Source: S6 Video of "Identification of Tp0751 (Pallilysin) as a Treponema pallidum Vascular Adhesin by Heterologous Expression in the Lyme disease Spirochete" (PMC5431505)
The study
The authors ask whether Tp0751, a surface protein of the syphilis spirochete Treponema pallidum, affects how bacteria behave at blood vessel walls under flow. T. pallidum cannot be cultured continuously, so they express Tp0751 in a non-infectious, adhesion-attenuated strain of the Lyme disease spirochete Borrelia burgdorferi and compare it with the parent strain, a strain expressing the B. burgdorferi adhesin BBK32, and an infectious strain.

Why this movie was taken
It is one of three representative intravital microscopy videos (S4 to S6) of postcapillary venules in the flank skin of live, anaesthetised C57BL/6 mice, filmed 5 to 20 min after tail vein injection of bacteria. The caption does not name the strain; from the file order it is probably the Tp0751-expressing one, but this is unsure. Green: GFP-expressing bacteria. Red: 2 MDa Texas Red dextran injected into the blood. Single panel, resonant-scanning confocal; the printed clock runs for about 2 min. Scale bar 25 µm.

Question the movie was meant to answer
How do the injected bacteria behave inside a venule of a living mouse, and do they interact with its wall?

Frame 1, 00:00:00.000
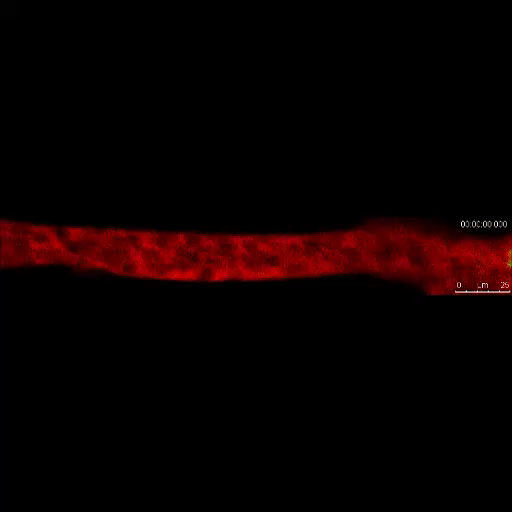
The postcapillary venule is carrying blood through the skin of a living mouse, with its endothelium still holding large molecules inside. The 2 MDa dextran marks plasma and stops sharply at the wall, with no visible haze in the surrounding tissue, so there is no gross leak. Dark patches mottle the lumen, which is roughly 20 µm wide here, because blood cells exclude the dextran. They are probably mostly red cells, and one frame cannot show their speed or direction.

Venules like this drain capillaries. Their slower flow and lower wall shear make them the usual site where leukocytes, and in earlier work *B. burgdorferi*, catch on endothelium. A spirochete that touches the wall must form bonds quickly enough to resist drag: short-lived bonds would slow it or let it roll, while durable ones would hold it still. The experiment asks whether a surface adhesin, probably Tp0751 in this movie, gives an otherwise poorly adhesive spirochete that ability.

At the start, almost no GFP signal lies along the venule. The exception is a small signal at the extreme end of the filmed segment, probably one or more bacteria cut off by the field edge. Whether they are attached or passing cannot yet be judged, so no wall interaction is established.

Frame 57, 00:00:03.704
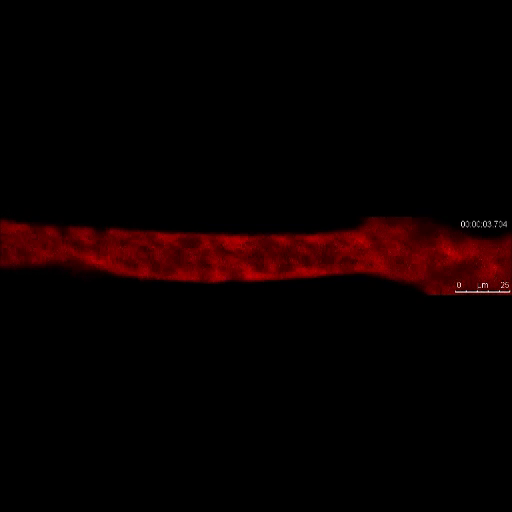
The blood is carrying spirochetes through the venule toward its wide segment, and none has stayed on the wall. A bright spirochete in the middle segment at 0.3 s is followed by one in the wide segment at 0.5 s, about 100 µm further on. If these are one cell, it moved at roughly 380 µm/s. A faint GFP smear near the narrow end at 2.4 s and an arched spirochete near the calibre change at 2.7 s fit the same direction, at about 500 µm/s. Another arched cell, mid-segment at 3.5 s, is gone by 3.7 s. Flow from narrow to wide is what a venule collecting blood should show, though each pairing assumes a single cell.

The GFP signal at the extreme wide end behaves differently. It is still there at 0.5 and 0.8 s, shifts about 7 µm across the lumen, and is gone by 1.1 s. That is far slower than the other cells, so it may have brushed the wall or lain in slow flow; the field edge hides any contact.

The cell shadows keep rearranging, which fits ongoing flow. Drag is probably carrying most bacteria past before lasting bonds form. Such passages do not show that the strain cannot adhere.

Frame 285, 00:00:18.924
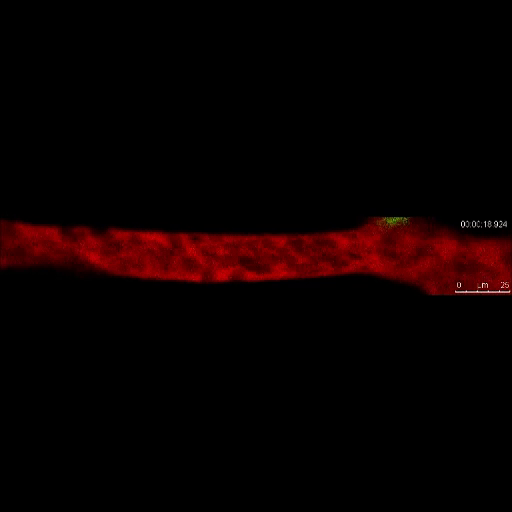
The blood delivers many more spirochetes, visible at about a third of the sampled times, and they travel toward the wide segment without stopping. At 6.4 s one about 18 µm long lies obliquely with one end at the wall near the narrow end. A cell of the same shape and tilt lies in the wide segment at 6.7 s, about 120 µm on, so the first was probably tumbling past at roughly 400 µm/s rather than tethered.

Another runs close to the opposite wall from 6.7 to 7.2 s, bending as it goes, at about 240–290 µm/s. Blood moves more slowly near endothelium, so this slower passage needs no adhesion, although weak, brief contacts could contribute.

At 18.9 s a broad, fuzzy GFP signal sits at the margin of the wide part, probably a bacterium outside the focal plane. The field edge hides whether it touches the wall, and arrest cannot be claimed unless it persists.

Small indentations in the plasma along the wall near the narrow end stay nearly in place while blood-cell shadows rearrange. They are perhaps endothelial nuclei or adherent leukocytes. Flow continues without visible dextran leakage.

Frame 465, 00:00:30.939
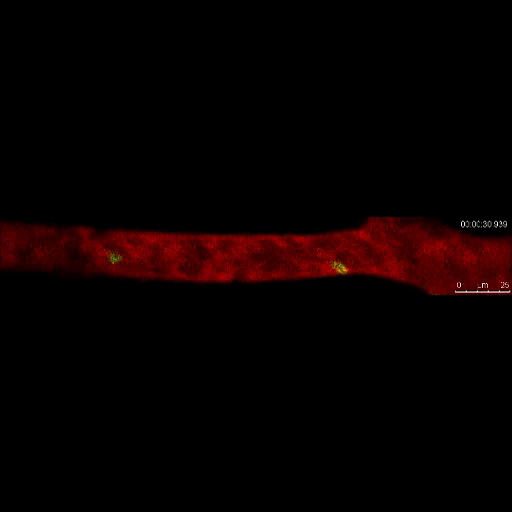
Flow sweeps a steady supply of spirochetes through the venule, and one passes slowly enough to suggest contact. The GFP signal at the margin of the wide part is gone by 19.2 s, so it did not arrest. Others follow, including four visible at once at 22.2 s, and each is gone by the next sampled time.

The exception is a thin, curved spirochete in the wide segment from 23.7 to 24.5 s. It first moves at roughly 90–100 µm/s and then at a few tens of µm/s as it leaves the field, while other bacteria pass at several hundred. Drag along endothelium above or below the focal plane would explain this; slow flow near the wall could also. In earlier work, *B. burgdorferi* dragging along skin venules took 1–20 s to cover 100 µm (PMC2408724).

At 30.9 s one spirochete lies mid-lumen near the narrow end, and another lies obliquely at the calibre change about 100 µm away, with one end within roughly a micrometre of the wall. A tether or a tumbling cell would look the same.

Of two small plasma indentations along the mid-segment wall, one creeps nearly 2 µm toward the other, which hardly moves. The creeping one is perhaps an adherent, crawling leukocyte.

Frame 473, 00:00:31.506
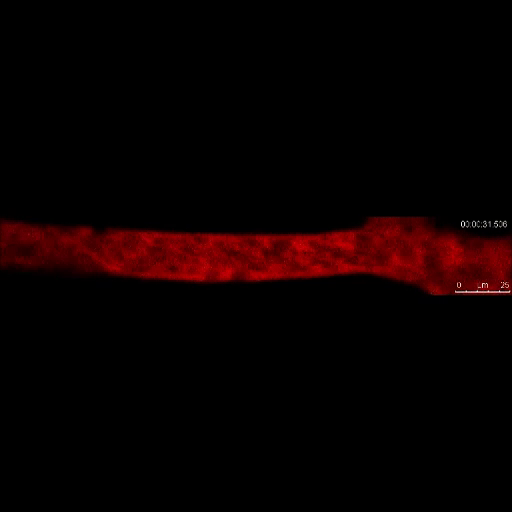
Flow has cleared both spirochetes, so the wall-side one did not arrest. By 31.2 s, less than 0.3 s after they were seen, no bacterium remains at either site or can be made out elsewhere in the venule, and none appears at 31.5 s. Any tether at the calibre change must have broken quickly. In earlier work, the commonest contacts of *B. burgdorferi* with skin venules were so brief that the cells still covered 100 µm in under a second (PMC2408724), so a very brief tether here is possible but unproven.

If both bacteria stayed in focus and left the same way, the one near the narrow end had to cross most of the field at over 500 µm/s. Slipping out of the focal plane would allow a lower speed.

The two plasma indentations along the mid-segment wall are distinct again in the same places, while nearby blood-cell shadows rearrange. That fits bodies attached to the wall, perhaps endothelial nuclei or adherent leukocytes, rather than cells carried in the stream.

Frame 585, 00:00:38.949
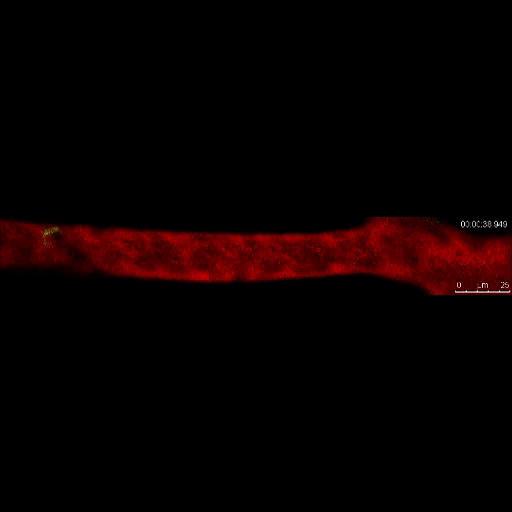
A spirochete reaches the endothelium near the narrow end, and a second GFP signal becomes a candidate for a lasting hold. At 38.4 s a diffuse bacterium lies mid-lumen beside the site, perhaps the same cell arriving. From 38.7 s a hook-shaped bacterium lies at the wall, with one limb running within about 2 µm of it and the other bending into the lumen around a dark shadow about 5 µm wide. It is still there at 38.9 s, which is longer than most free cells stay visible, though a few tenths of a second cannot establish arrest.

A dark body lay along this stretch of wall in the seconds before the bacterium arrived, so the shadow may be an adherent leukocyte that it has caught against.

At the margin of the wide part, a very faint GFP signal appears by 32.5 s and recurs at nearly the same spot to 38.7 s. It is perhaps an arrested bacterium mostly out of focus, though the field edge hides its contact. Several bright bacteria, including one beside this spot at 37.9 s, pass within single sampled times.

Of the two mid-segment plasma indentations, one creeps about 2 µm toward its neighbour, as a crawling leukocyte might, while the neighbour stays.

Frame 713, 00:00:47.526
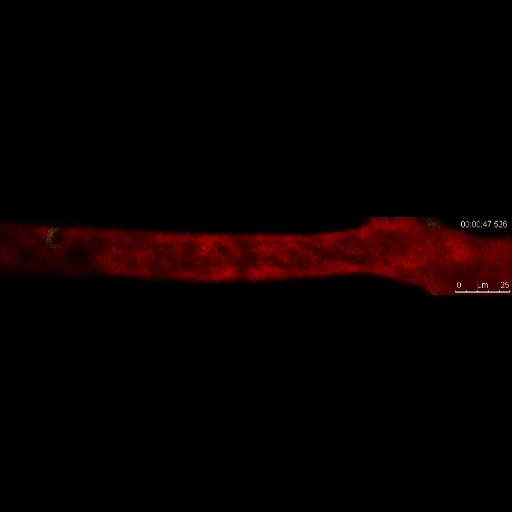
A spirochete has now arrested at the venule wall, the first clear lasting hold in this movie. The hooked bacterium near the narrow end stays within about 2 µm of the same place from 38.9 to 47.5 s, while blood-cell shadows downstream and upstream of it keep rearranging. Its grip therefore outlasts many passages of free blood, so my earlier alternative of a bacterium merely bent in passing no longer fits.

Its body still changes shape: the limb along the endothelium shortens by 41.9 s, and more of the cell then curves into the lumen. Part is probably anchored while the rest is moved by drag, by its own periplasmic flagella, or both. A dark shadow persists inside the curve, so it may be held against an adherent leukocyte rather than directly on endothelium. Bonds through the expressed adhesin are plausible but not shown.

The faint bacterium at the wide margin also persists, now over 12 s, and is slightly clearer at 47.5 s, which strengthens the case for a second arrest.

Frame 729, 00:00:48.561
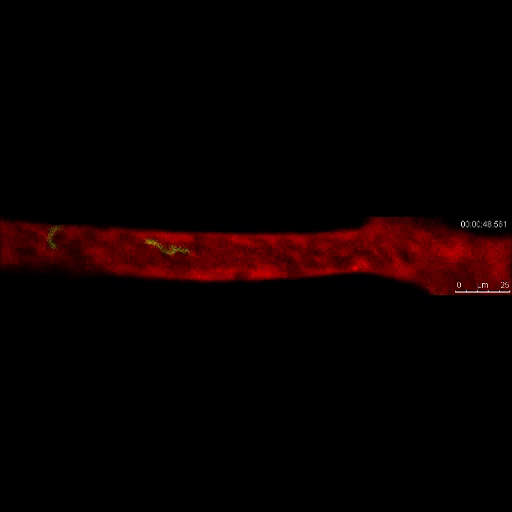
The arrested spirochete keeps its hold while the blood carries other bacteria past it. It has stayed near the narrow end for almost 10 s, with one tip reaching toward the endothelium and its curved body in the lumen. The dark shadow within the curve, about 5 µm wide, stays darker than the plasma on either side at every sampled time, while shadows elsewhere come and go. A blood cell in the stream would not do that, so the bacterium is probably wrapped around an adherent leukocyte or another body fixed to the wall.

A compact bacterium near the opposite wall at 48.0 s is followed at 48.3 s by a faint GFP smear about 90 µm further toward the wide segment, as one cell carried at some 300 µm/s would appear. By 48.6 s a roughly 20 µm, wavy spirochete stretches along the lumen back in the middle segment, its nearest end about 5 µm from the wall. It must be a different cell, since flow runs the other way.

The faint bacterium at the wide margin fades from 48.0 s and is undetectable by 48.6 s. A focus shift could hide it, or it may have let go, so the case for a second arrest is now less secure.

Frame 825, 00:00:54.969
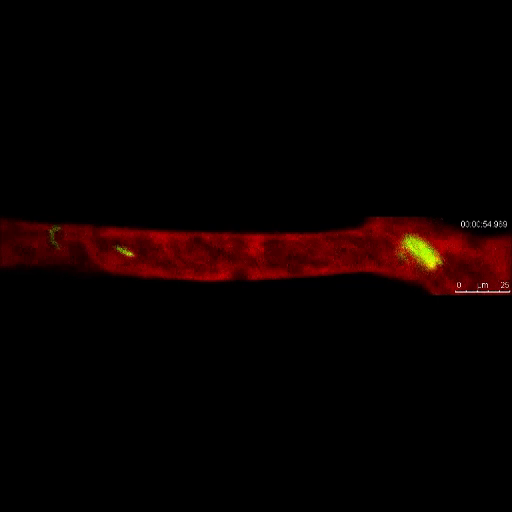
The arrested spirochete withstands another 6 s of flow, bringing its hold to about 16 s. Its C-shaped body barely changes and still curves around the persistent dark shadow while other blood-cell shadows rearrange. The cell therefore seems held along more than one tip, perhaps against an adherent leukocyte as well as endothelium.

Other bacteria still pass: a compact one just beyond the arrested cell at 49.6 s is gone by 49.9 s. At 54.7 s a very bright GFP body lies in the middle segment, and at 55.0 s one about 24 µm long and 8 µm broad lies in the wide segment, about 115 µm further on. They are probably the same body, carried at roughly 490 µm/s and so not adhering. A single *B. burgdorferi* is only about 0.3 µm thick, so this is probably a clump, or less likely a leukocyte carrying bacteria, broadened by movement during the scan. A short spirochete also lies mid-lumen at 55.0 s.

These transient cells share a similar slant, as movement during scanning could produce, so an oblique cell near the wall is weak evidence for a tether. The faint bacterium at the wide margin does not reappear, leaving a second arrest unconfirmed.

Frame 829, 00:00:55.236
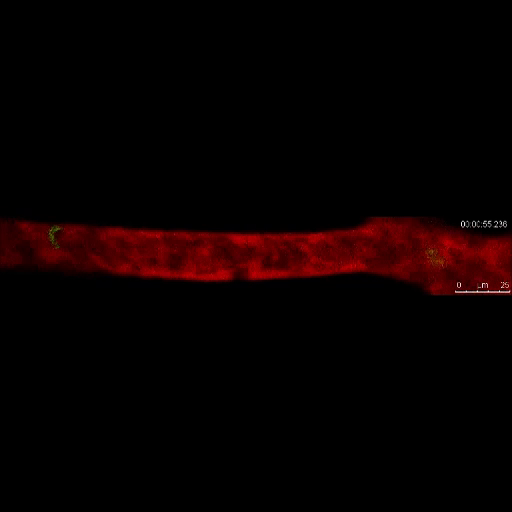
Flow has carried the GFP-bright body out of the wide segment within 0.27 s, so it shows no sign of a firm arrest. A faint, patchy GFP signal remains, overlapping the end of the body's former position that faced the wide end. It could be a trailing part of the same clump, or the short mid-lumen spirochete seen 0.27 s earlier: that cell is gone from its place, and moving some 140 µm downstream would need about 530 µm/s, within the range of other passages here. Whether any of it is held there depends on it lasting.

The arrested spirochete near the narrow end, by contrast, keeps its place and C shape while the blood-cell shadows around it rearrange. Both it and the transient bacteria were in the same flowing blood, so its hold probably reflects local anchoring rather than stalled flow. Whether the expressed adhesin supplies that anchor cannot be told here.

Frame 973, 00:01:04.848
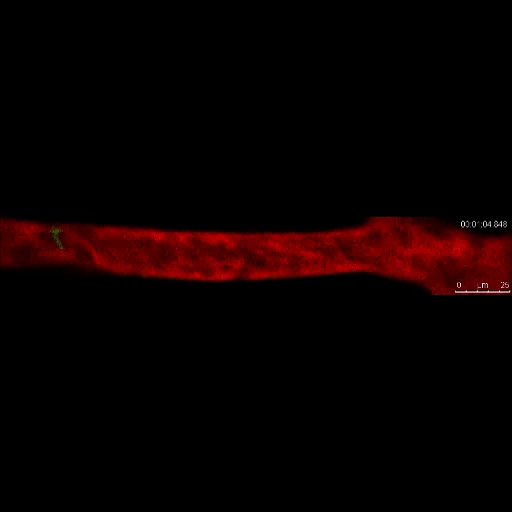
The arrested spirochete keeps its hold for a total of about 26 s, but its body moves about that anchor. From 55.2 to 58.4 s the C shape opens, and the end lying in the lumen swings roughly 1–3 µm toward the wide segment; the end near the wall stays almost in place through 64.8 s. The wall end is therefore probably the main anchor. Drag could swing the loose end, since the swing is in the direction of flow, but the cell's own flagella could also move it. The dark shadow it had curved around becomes indistinct as the body straightens.

The hold also survives a direct encounter. At 63.8 s a long, very bright GFP streak overlaps the arrested cell and extends along the same wall; by 64.0 s the streak is gone and the cell remains in place and shape. It was probably a fast clump or several bacteria passing at once.

Free bacteria pass at about half the sampled times. The patchy GFP in the wide segment is gone by 55.5 s, so nothing there was held visibly. A bright, arched GFP body mid-lumen at 60.0 s, again probably a clump, is seen at only one sampled time: clumping alone did not produce arrest.

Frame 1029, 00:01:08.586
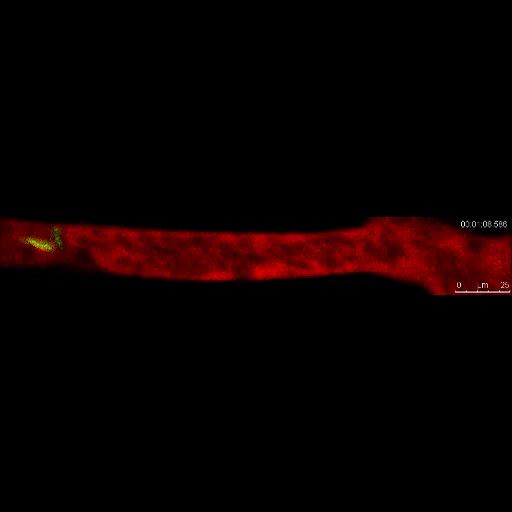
The arrested spirochete holds on for another 4 s, about 30 s in total, and now barely moves about its anchor. The end near the wall stays in place, and the lumen end shows only slight bending, so the earlier swing has settled while blood-cell shadows keep rearranging around it. Probably the bonds are durable, or broken ones are replaced before drag can peel the cell off. Its GFP signal stays level through this interval, so it has neither left focus nor lost contact gradually.

Free bacteria still pass without visible capture. A faint one at the wide segment's margin at 65.4 s, a compact bright one close to the wall near the calibre change at 66.2 s, and a faint one at the wall opposite the arrested cell at 68.1 s each appear at only one sampled time.

At 68.6 s a bright, roughly 17 µm spirochete lies obliquely with its end about 2 µm from the arrested cell's lumen end. It may have caught there, but a chance passage looks the same until it persists.

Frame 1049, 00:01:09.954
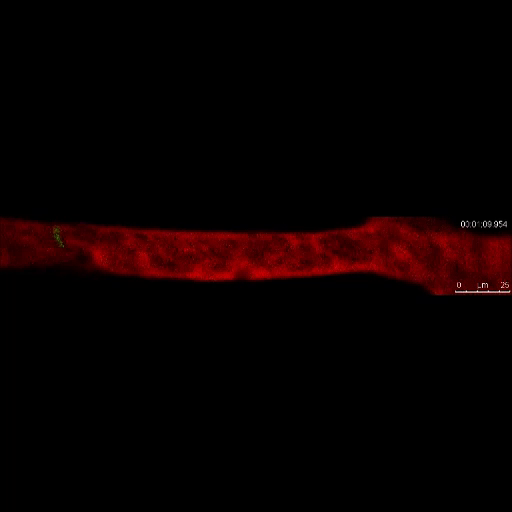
The arrested spirochete keeps its hold, now about 31 s in total, and the bright bacterium beside it was only passing. That neighbour is gone by 68.9 s, so it did not catch lastingly on the arrested cell, and any contact dislodged neither its wall end nor its lumen end. The arrested cell stays in place as a nearly straight, roughly 9 µm body, with blood-cell shadows rearranging around it.

The blood delivers a brief cluster to the wide segment at 68.9 s: an arched GFP body near the margin, a compact bright one deeper in the lumen and a faint third. All are gone by 69.2 s. A faint signal near the wall at the narrow end at 69.4 s, and a short spirochete about 3 µm from the wall near the calibre change at 69.7 s, are equally brief. Being near the endothelium is therefore not enough for arrest; capture probably requires contact and bonds that form before drag sweeps the cell on.

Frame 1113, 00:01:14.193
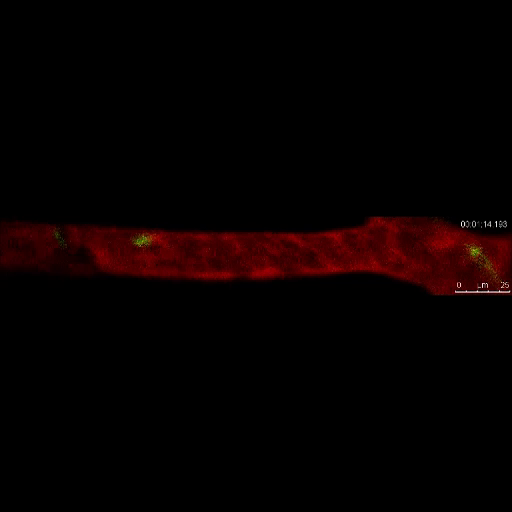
A second spirochete now holds in this venule, in the wide segment, while the first extends its arrest to about 35 s. The new one appears between 71.3 and 71.6 s and is present at every sampled time through 74.2 s, its brighter end staying within about 1–2 µm while blood-cell shadows rearrange around it. Free bacteria vanish between samples, so about 2.6 s here suggests attachment. Because it lies away from the visible side walls, it is probably anchored to endothelium above or below the focal plane, or perhaps to a leukocyte.

Its bright end is steadier than its fainter, roughly 16 µm tail, which slants downstream toward the wide end. One-end anchoring with the tail trailing in flow would explain this. A bright bacterium overlaps the tail at 74.0 s and is gone by 74.2 s without dislodging it.

Two bright bacteria in the middle segment at 71.0 s match two near opposite walls at the calibre change at 71.3 s, a speed of about 350–400 µm/s. Either could be the cell that then caught in the wide segment, but one arriving unseen is equally possible. GFP bodies at 73.4 and 74.2 s, about 8 µm apart near the narrow end, are separated by times when neither is visible, so they are probably two passages.

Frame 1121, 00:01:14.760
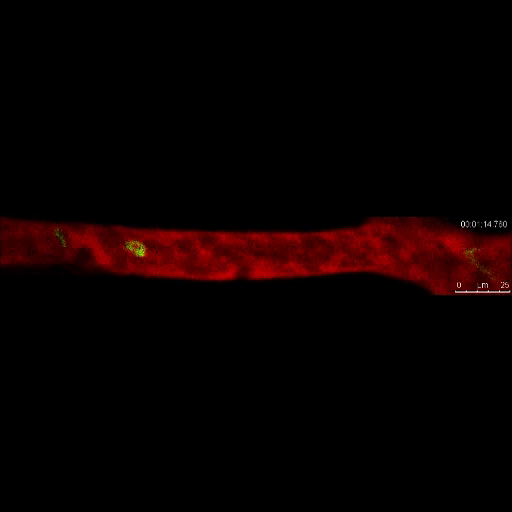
Both holding spirochetes keep their grip while the blood sweeps other bacteria past them. The first, near the narrow end, stays put, bringing its arrest to about 36 s.

The one in the wide segment now reaches about 3.2 s. At 74.5 s a bright GFP body lies about 5–8 µm from its head, close enough perhaps to touch, but by 74.8 s that body is gone and the holder remains, fainter. Its dimming probably reflects a focus shift, or a passing cell that had added to the earlier brightness. Its tail also keeps nearly the same line, so a second anchor is possible, though steady drag would align a trailing tail just as well.

The bright bacterium near the narrow end is absent at 74.5 s, and a looped GFP body lies about 5 µm from its former place at 74.8 s. These are probably separate passages, although one cell leaving and re-entering focus cannot be excluded.

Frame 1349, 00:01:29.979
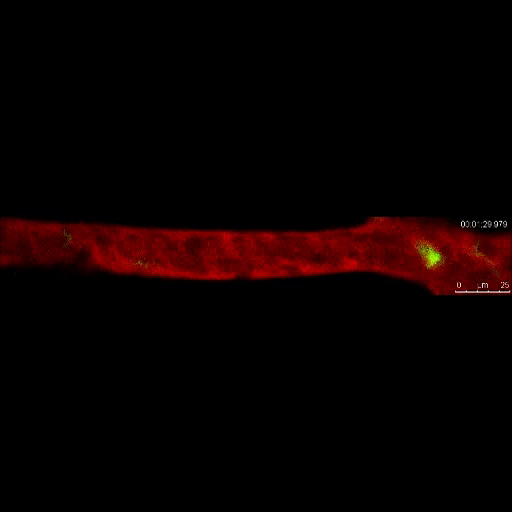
The venule wall now holds two spirochetes durably, and the first is creeping downstream with part of the wall beside it. The bacterium near the narrow end, held for about 51 s, moves roughly 3 µm toward the wide segment, at about 0.2 µm/s, while the calibre change and the mid-segment indentation hardly shift. A dark indentation that has formed between it and the wall moves the same way by a similar distance. The cell may therefore be carried by, or held against, a crawling leukocyte. Bonds breaking and re-forming under drag, or its own motility, could also move it.

The wide-segment spirochete persists to about 18 s, confirming a second arrest. Its head stays within a few micrometres while its tail swings, which favours one main anchor near the head. A very large GFP clump lingers at the margin for about 0.2 s at 78.8–79.0 s, and a bright body overlaps this cell at 79.3 s; by 79.6 s both are gone and the cell holds.

A faint GFP signal appears between 80.1 and 80.6 s about 5 µm from the opposite wall beyond the first cell and is still there at 90.0 s, perhaps a third, out-of-focus arrest. A clump-like body near the narrow end at 89.7 s and in the wide segment at 90.0 s fits one body carried at about 600 µm/s.

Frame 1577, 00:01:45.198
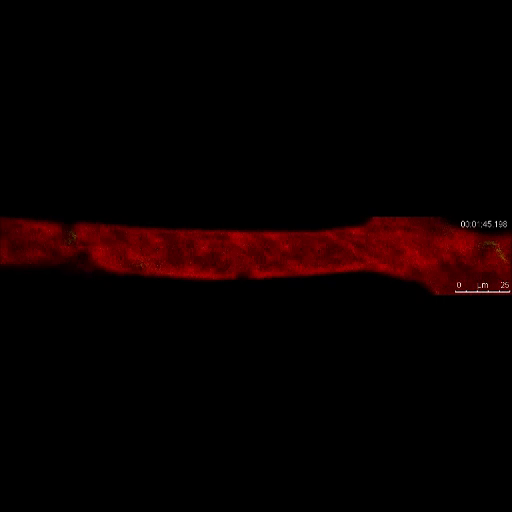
The wall now probably holds three spirochetes, and the first two are creeping downstream. The first, held for about 66 s, shifts another 2 µm toward the wide segment, about 0.14 µm/s. A dark indentation in the plasma between it and the wall deepens and shifts the same way by about 1 µm, while a dark body at the opposite wall stays. This fits a bacterium bound to an adherent leukocyte that crawls or is pushed along; such a slow pace overlaps that of monocytes patrolling microvessels, around 12 µm/min in other work (PMC5742122). Bond turnover under drag remains possible.

The second, held for about 34 s, moves roughly 7–8 µm toward the wide end between 88 and 100 s and goes from a slanted line to a hook. At 97.7 s it seems to extend back the other way, but only at that sampled time, so a passing cell probably overlapped it.

The faint GFP signal beyond the first cell persists to 105.2 s, about 25 s in total, supporting a third arrest. A compact bacterium over it at 97.4 s and one beside the wall at the calibre change at 97.7 s fit one cell passing at some 375 µm/s, gone by 98.0 s. A slender one near the latter place at 100.1 s is therefore a separate passage.

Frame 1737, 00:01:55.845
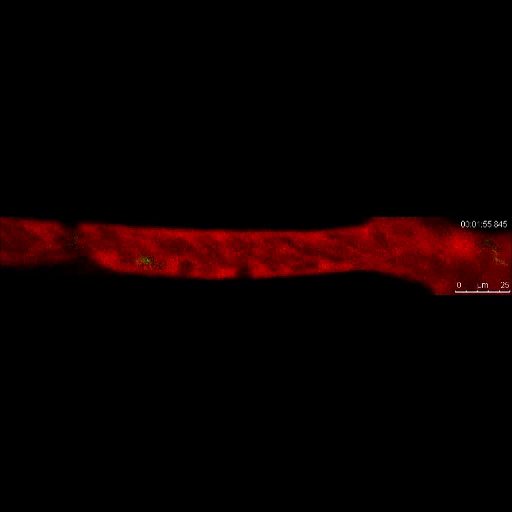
All three spirochetes keep their hold at the venule wall, and the creep of the first has slowed. The first cell, held about 77 s, and the second, about 44 s, stay within roughly 1–2 µm while blood-cell shadows rearrange around them. The first moved well under 1 µm, where its earlier pace would have carried it about 1.5 µm, although it is now so faint that its position is uncertain. Its slow fading is gradual, as bleaching or drift out of the focal plane would give, rather than sudden as detachment would. The dark indentation between it and the wall is still there, deeper than before, so any leukocyte holding it has also stayed.

The third brightens from about 111 to 115.8 s at almost the same spot, for about 35 s in total. That makes its arrest more secure, and it has probably come closer to focus, though its apparent 5 µm from the wall suggests anchoring above or below the plane.

Free bacteria still pass: a bright curved one near the third cell at 107.0 s and a compact one in the wide segment at 110.5 s are each seen at only one sampled time. Capture is therefore rare but durable; linking it to Tp0751 needs the parent strain.

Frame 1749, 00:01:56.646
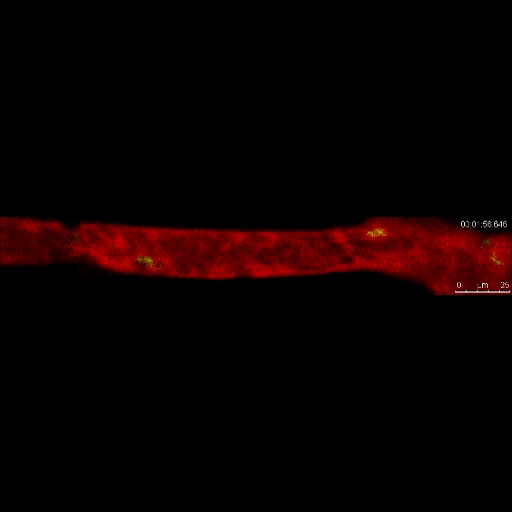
The wall keeps its grip on all three spirochetes while the blood carries others through in fractions of a second. The first cell, held about 78 s, is very faint but does not move measurably. The third, beyond it near the opposite wall, becomes two to three times brighter within 0.8 s while shifting by only about 1–2 µm. It has probably come into focus as its body moved on its anchor, though a second bacterium catching on it would look similar.

The second keeps its hook, with a compact GFP spot roughly 5 µm from the hook's nearer end. The spot and hook together span about 12–14 µm, so they are probably one cell whose middle dips out of focus, though two neighbouring bacteria are possible.

At 116.1 s a bright, roughly 10 µm spirochete passes about 10 µm across the lumen from the third cell. It is gone by 116.4 s, when one lies near the narrow end, and by 116.6 s one lies at the calibre change, about 4 µm from the wall. Flow runs toward the wide segment, so the last two could be one cell at nearly 700 µm/s, while the first was a separate passage. The last one's arrest cannot yet be judged.

